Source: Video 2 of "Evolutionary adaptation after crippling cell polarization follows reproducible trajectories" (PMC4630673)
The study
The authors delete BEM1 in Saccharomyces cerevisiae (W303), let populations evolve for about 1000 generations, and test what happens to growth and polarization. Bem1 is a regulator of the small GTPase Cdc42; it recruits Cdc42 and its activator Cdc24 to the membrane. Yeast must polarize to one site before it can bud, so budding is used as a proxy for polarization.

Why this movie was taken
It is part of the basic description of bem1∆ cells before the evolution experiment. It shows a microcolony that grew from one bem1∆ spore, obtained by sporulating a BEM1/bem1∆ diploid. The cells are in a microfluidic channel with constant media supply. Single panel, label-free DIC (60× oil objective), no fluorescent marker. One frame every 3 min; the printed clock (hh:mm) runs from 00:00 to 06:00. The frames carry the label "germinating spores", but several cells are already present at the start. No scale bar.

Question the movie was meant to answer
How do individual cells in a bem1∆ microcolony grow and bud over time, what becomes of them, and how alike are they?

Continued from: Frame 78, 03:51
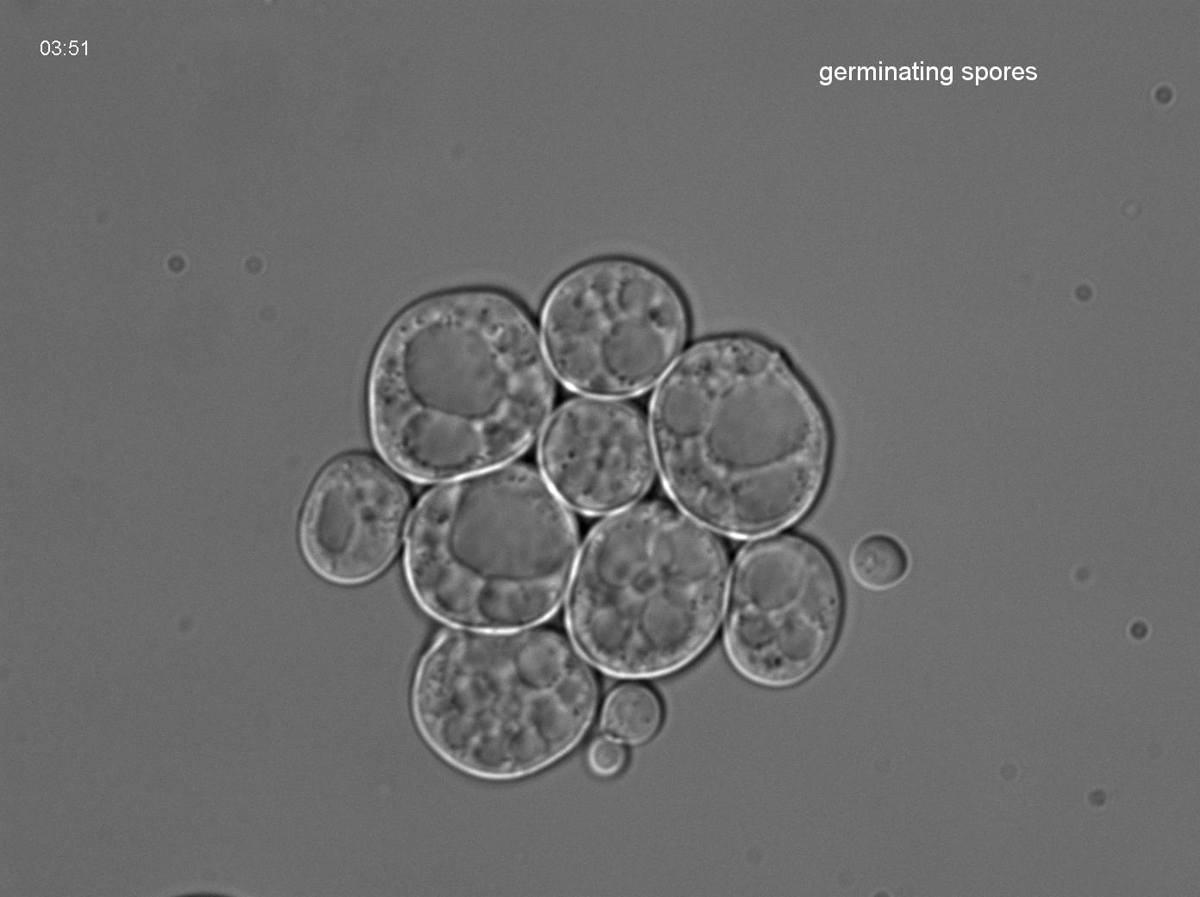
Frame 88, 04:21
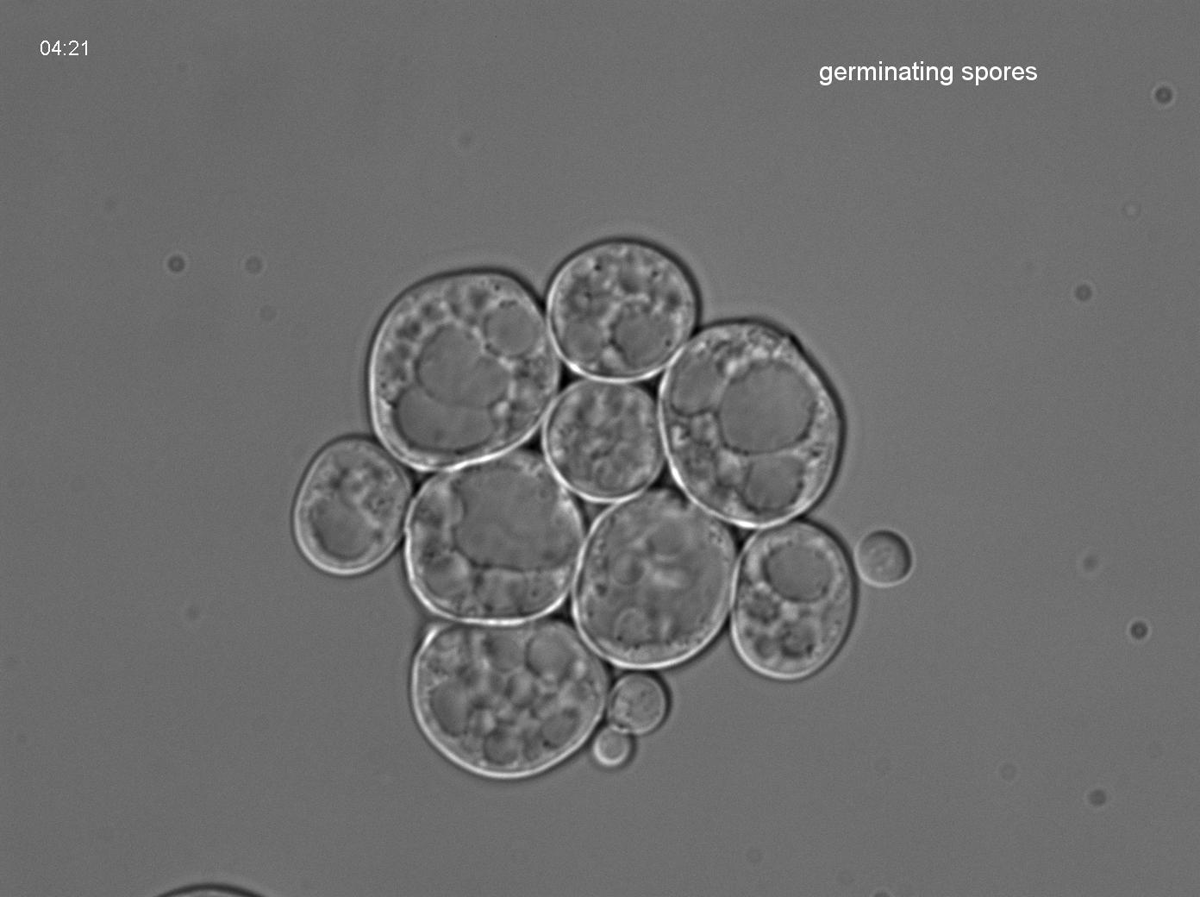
The cell between the flank bud's mother and the oval body reorganises its interior drastically while its neighbours keep enlarging evenly. Its several distinct vacuoles merge between 04:06 and 04:15 into one large, smooth region crossed by folded membranes. By 04:21 this fills nearly the whole cell, leaving a thin granular rim of cytoplasm. Rapid vacuole fusion, with membrane fragments trapped inside, could explain this. So could failure of the vacuolar membrane, which would release hydrolases and precede death. The cell's outline holds and its size barely changes, so it has not burst; whether it lives depends on what follows.

Something also begins to fill the gap between this cell, the central cell and the flank bud's mother. The gap, empty until about 04:00, turns grey by 04:12 while the colony's other gaps stay dark. A body is probably entering from another plane, perhaps a bud from one of these neighbours.

Most other large cells widen by about 1–6% without a visible bud, so biosynthesis still outpaces polarization. The corner on the lowest cell stays a small point. The flank bud gains roughly 5–8% and its mother about 3%. The smallest cell's bud and the freed daughter do not enlarge measurably, so early polarization does not guarantee sustained growth.

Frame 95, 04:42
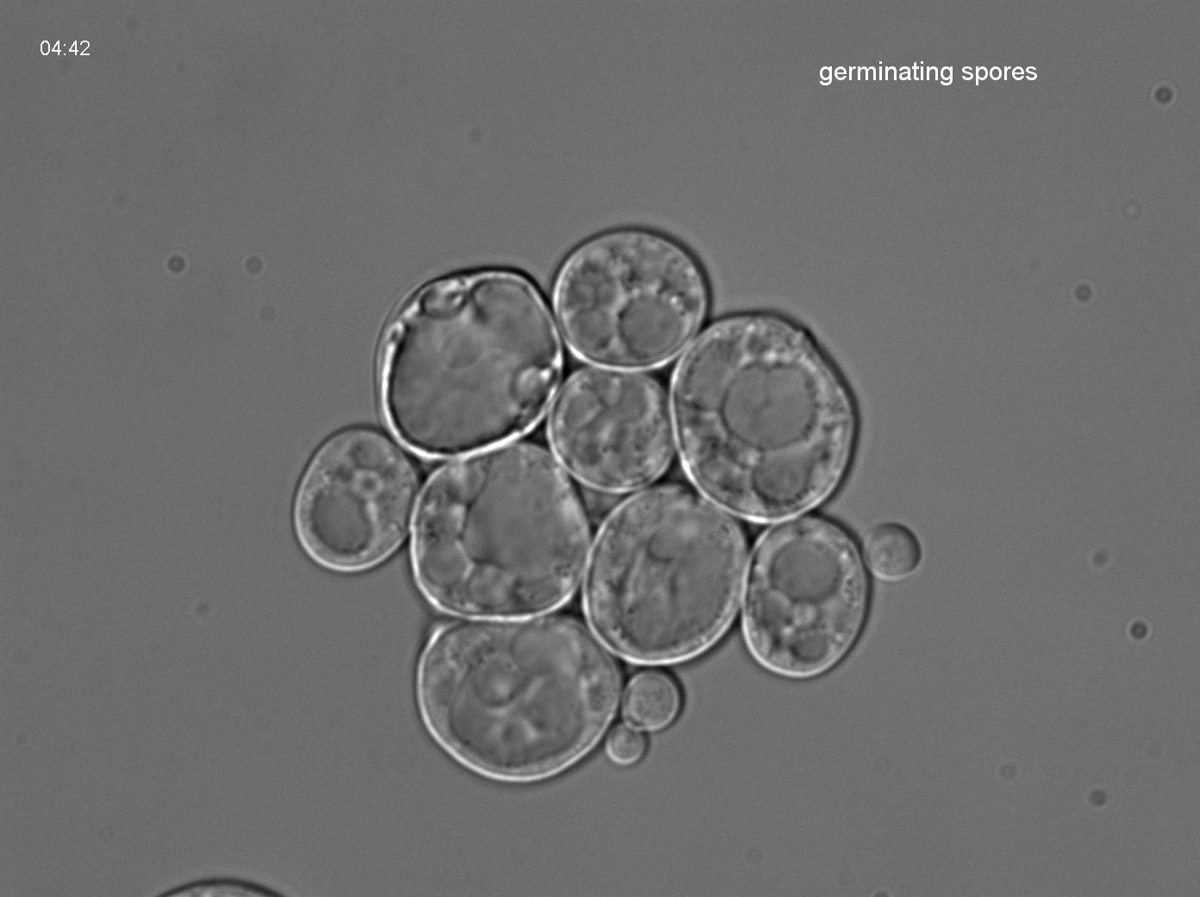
The upper-left cell, one of the largest and never seen to bud, has abruptly collapsed and is probably dead. At 04:33 it still has several vacuoles within granular cytoplasm. By 04:36 a nearly featureless interior fills it, with only a few refractile remnants pressed against the wall, and its outline then shrinks by a few percent. Shrinkage after hours of swelling suggests loss of turgor through a failed plasma membrane, perhaps overstretched by isotropic growth, although vacuole rupture could have come first. The wall itself holds, so the cell does not burst apart.

The lowest cell's many vacuoles give way between 04:36 and 04:42 to one large compartment with folded membranes inside, as in the middle cell earlier. Both keep their size, and the middle cell's internal membranes keep shifting. This favours massive vacuole fusion over immediate death, though either may still fail.

The flank bud still gains about 5% while its mother gains about 2%. The grey body in the gap beside the central cell widens, and the side of the flank bud's mother facing it flattens, as if pressed by a growing, turgid neighbour. No other new bud appears.

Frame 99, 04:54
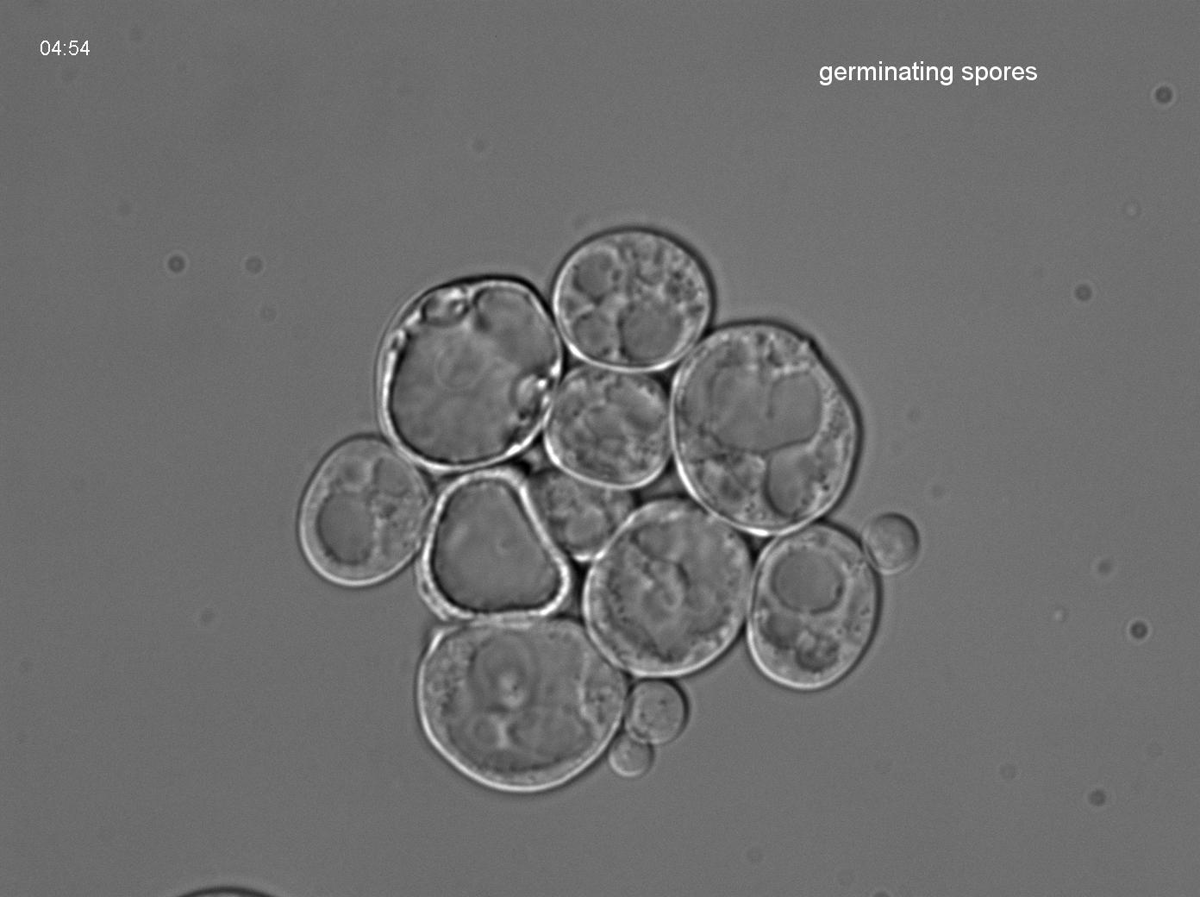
The flank bud's mother collapses and is probably dead, so having managed to bud did not protect it. It still has vacuoles and granular cytoplasm at 04:48. By 04:51 the interior is smooth, ringed by a thick bright rim, and by 04:54 the cell is about 15% narrower, a greater shrinkage than in the upper-left cell. Sudden turgor loss through a ruptured plasma membrane fits, with the relaxed wall probably forming the rim. Its bud keeps its vacuoles and even enlarges slightly, so cytokinesis had probably already separated their cytoplasms; it now looks like an independent daughter.

The grey body in the gap beside the central cell comes into focus as a small granular cell, starting at 04:48, before the collapse. It sharpens too suddenly for growth alone, so it probably shifts into the focal plane as the cells move apart. It may be a cell that was hidden from the start, or a bud grown out of plane since about 04:00: the flank bud reached a comparable size in about an hour. Its mother cannot be identified.

The upper-left cell does not recover. The middle and lowest cells keep their size and cytoplasm while their internal membranes shift, which further supports vacuole remodelling rather than death.

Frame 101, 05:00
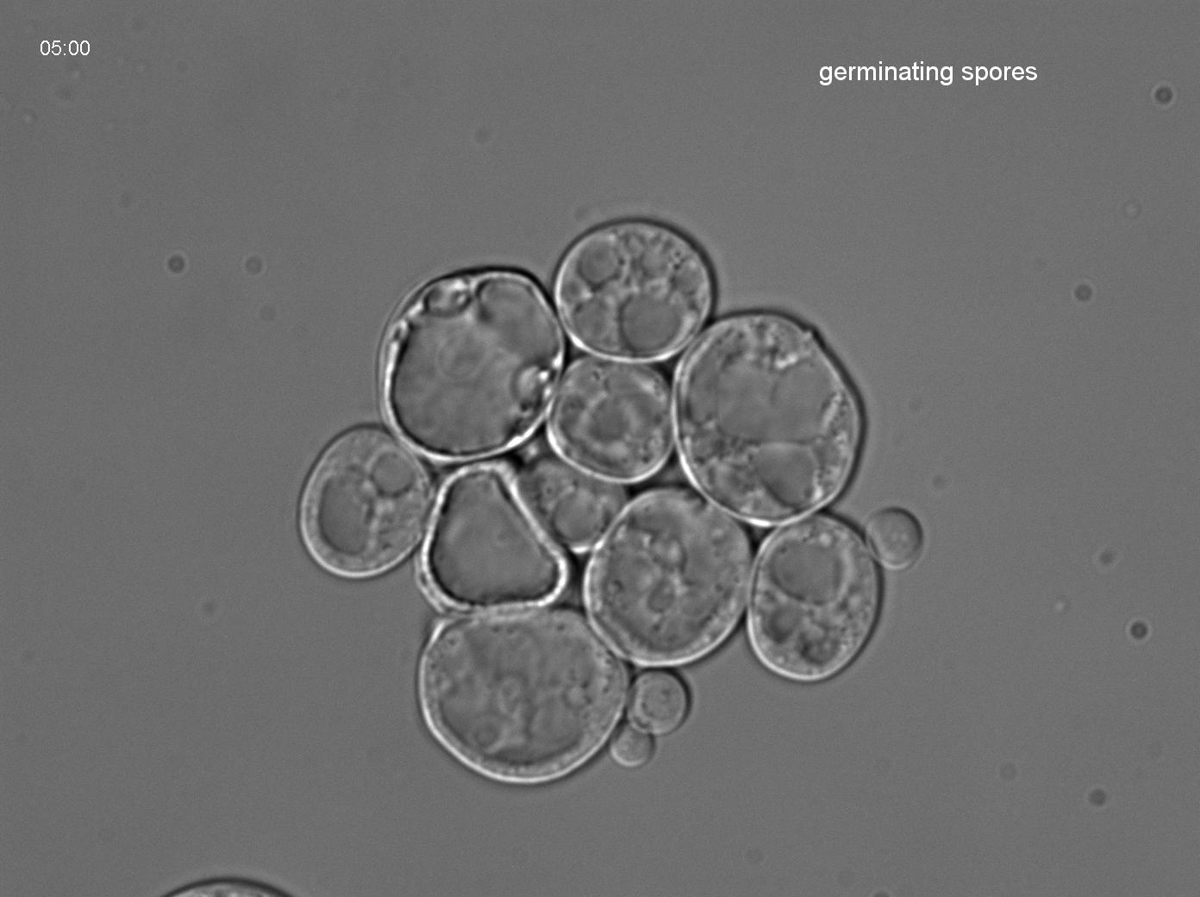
The dead cell is now soft enough for its living neighbours to reshape. The flank bud's mother shows no recovery, its interior still smooth inside the thick rim. Its side facing the small granular cell turns from straight to slightly concave as that cell pushes into the space. A wall without turgor behind it yields, while the neighbour is still pressurised, which supports plasma-membrane failure as the cause of the collapse. The upper-left cell also stays unchanged, so both deaths look final.

Living cells keep remodelling their vacuoles. In the rightmost cell the main vacuole spreads and its lower lobe broadens, probably through continued fusion. In the lowest cell the boundary between the large compartment and the granular cytoplasm blurs. That could be membrane reorganisation, early vacuolar leakage or a focus shift, but the cell keeps its size, so it is not yet collapsing. The flank bud stays intact, and its fate remains separate from its mother's. No new bud appears.

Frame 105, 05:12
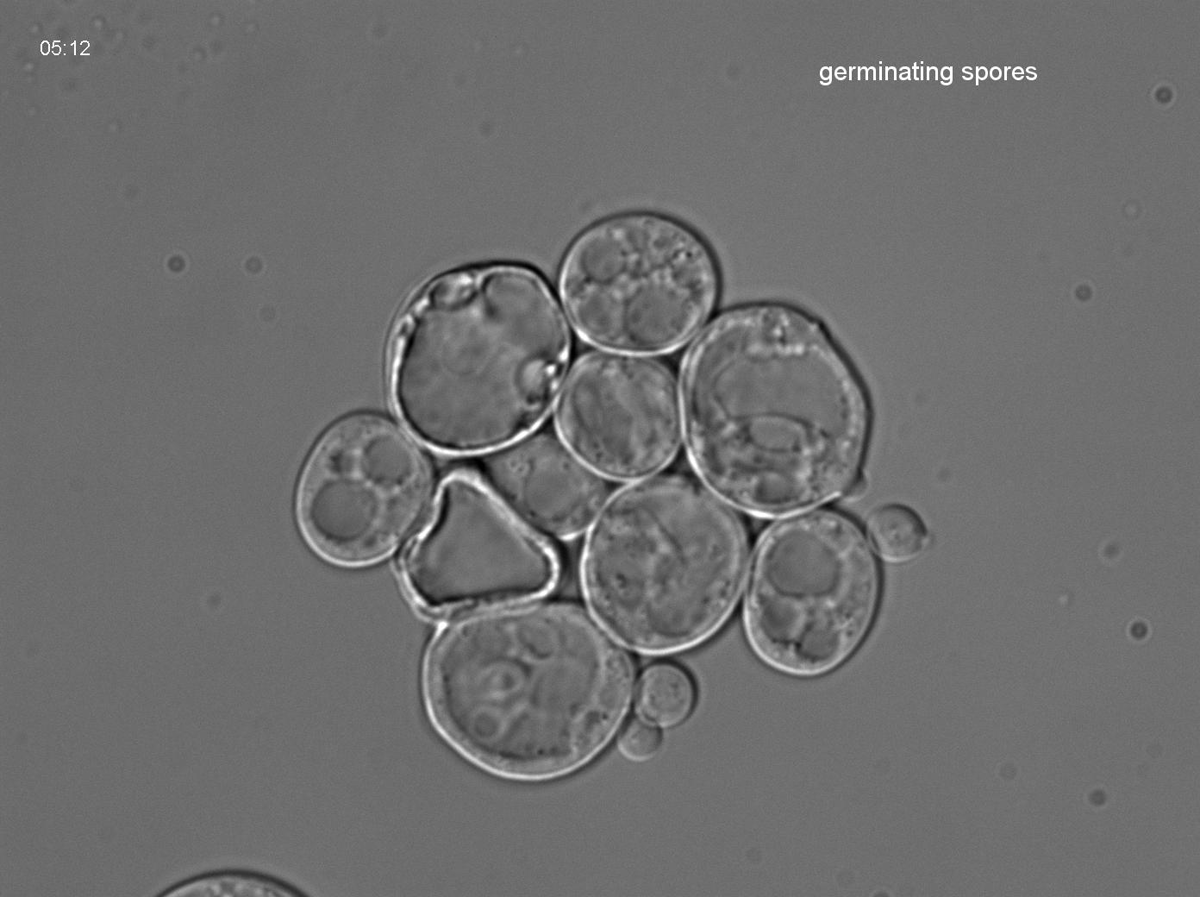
The flank bud now reshapes its own dead mother, which supports reading the two as separate cells. As the bud shifts inward it presses a deep notch into the mother's wall, and the mother's lower corner spreads outward. The bud keeps its rounded outline and intact vacuoles, so a turgid cell is deforming a wall with no pressure behind it. The small granular cell also occupies more of the gap.

In the lowest cell, a sharp boundary between vacuole and cytoplasm returns by 05:09, with round membrane-bound bodies inside the large compartment. This argues against the vacuolar leakage I considered earlier. The central cell's vacuoles now give way to a broad, folded region, and the rightmost cell's lower vacuole becomes a ring-like compartment, so membrane remodelling is widespread among living cells.

Tiny protrusions appear on the freed daughter's outer end and on the rightmost cell's lower flank, away from its stalled point. Either could be an incipient bud or adhering material; only growth will tell.

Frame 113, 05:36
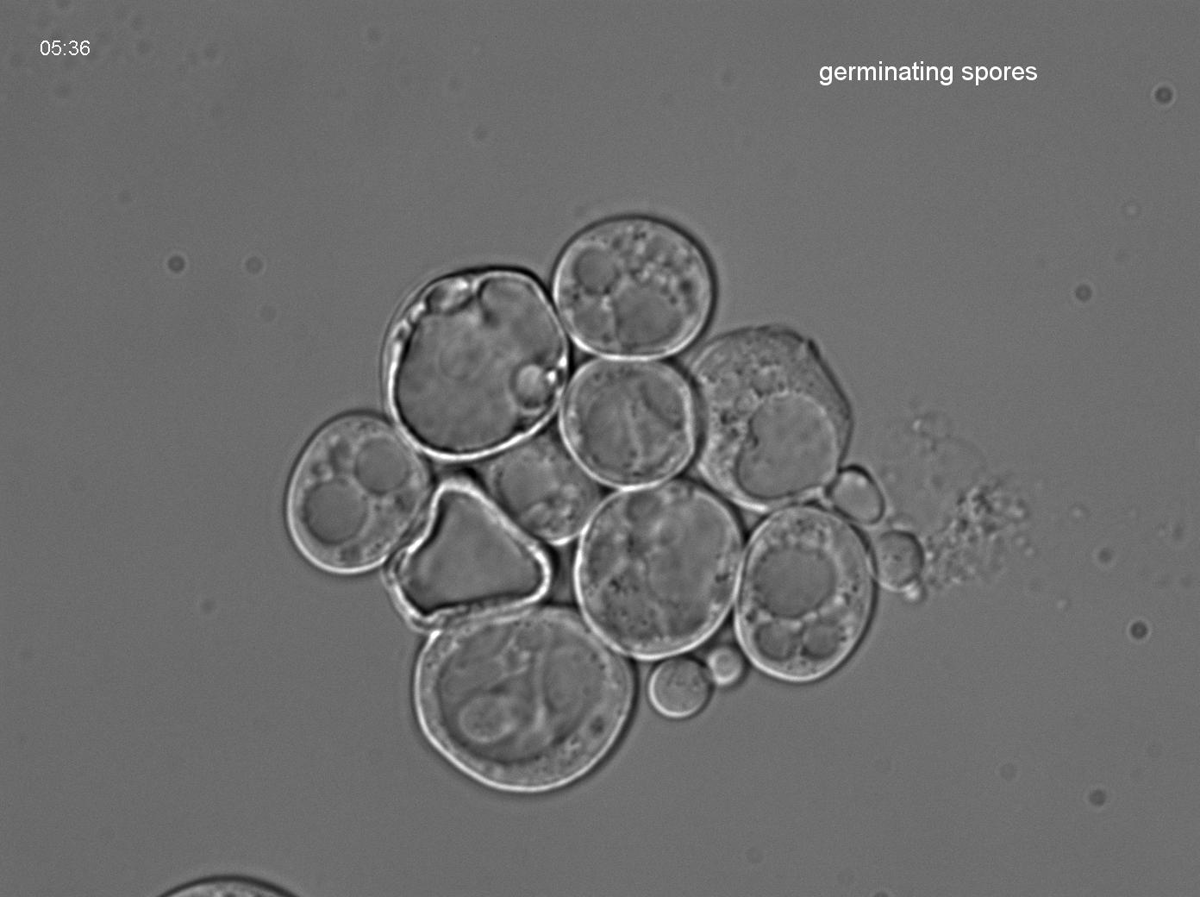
The rightmost cell finally polarizes, then bursts while its bud is still small. The protrusion on its lower flank was a bud: it grows from a speck at 05:12 to over a quarter of the mother's width by 05:27, faster than any earlier bud here. The stalled point was therefore not the site used. By 05:30 granular contents lie outside, beside the bud; the mother has shrunk by roughly 15% and lost its crisp outline, though a rounded, vacuole-like compartment remains inside. Unlike the two earlier deaths, this one visibly expels contents, so wall and plasma membrane must both have opened. The thin, newly made wall of the bud or neck is a likely weak point, especially under the tension of a swollen mother, but the breach is not visible. The bud has also shrunk and looks empty, consistent with cytoplasm still shared with its mother.

The turgid central cell now bulges into the dead cell. By 05:33 the smallest cell has swung round, so that its bud now points to the opposite side; the colony's relaxation or medium flow probably turned it. The bud looks about a fifth narrower, probably because it now lies at another depth. The freed daughter's protrusion grows from a speck into a small round knob, so it is probably an incipient bud.

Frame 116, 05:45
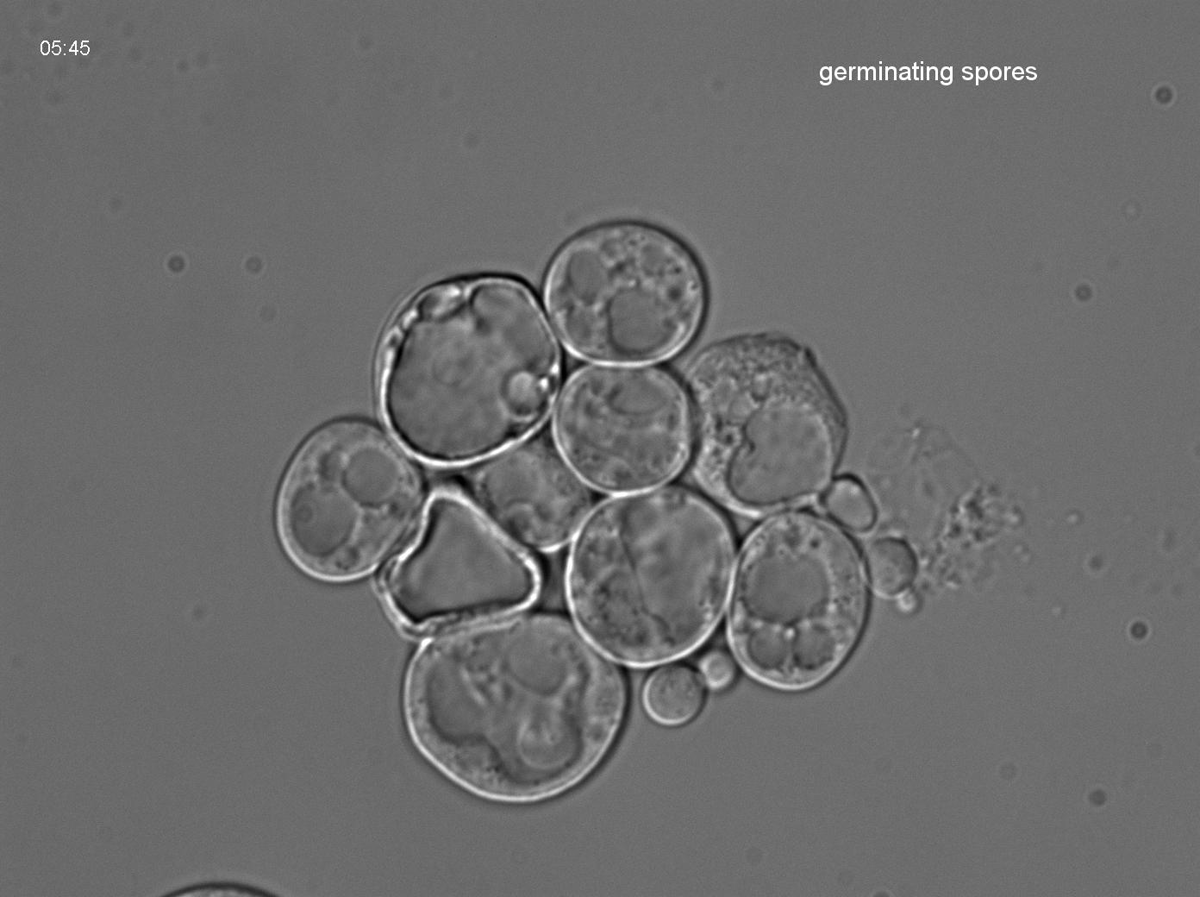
The surviving cells keep rearranging their vacuoles, and no further cell is lost. The freed daughter's protrusion is the one outgrowth that advances: it widens by about a fifth or more in nine minutes and is distinctly round, so this small cell is very probably budding, some three hours after it separated. The smallest cell's bud does not grow measurably; nine minutes is too short to call it arrested.

In the lowest cell, a round membrane-bound body travels about a third of the cell's width through the large compartment. Such free movement fits a vesicle suspended in a fluid vacuolar lumen, perhaps trapped during the earlier fusion. The vacuole's outline also becomes lobed, which suggests slack membrane, while the cell keeps its size and turgid shape. In the middle cell, the boundary between vacuole and granular cytoplasm sharpens, and the central cell's internal folds shift again.

The burst cell does not recover, yet it shrinks little further. Its large vacuole-like compartment remains distinct, so vacuole rupture was probably not what opened this cell. Much of the expelled material stays beside it, perhaps as aggregated cytoplasm still stuck to the colony.

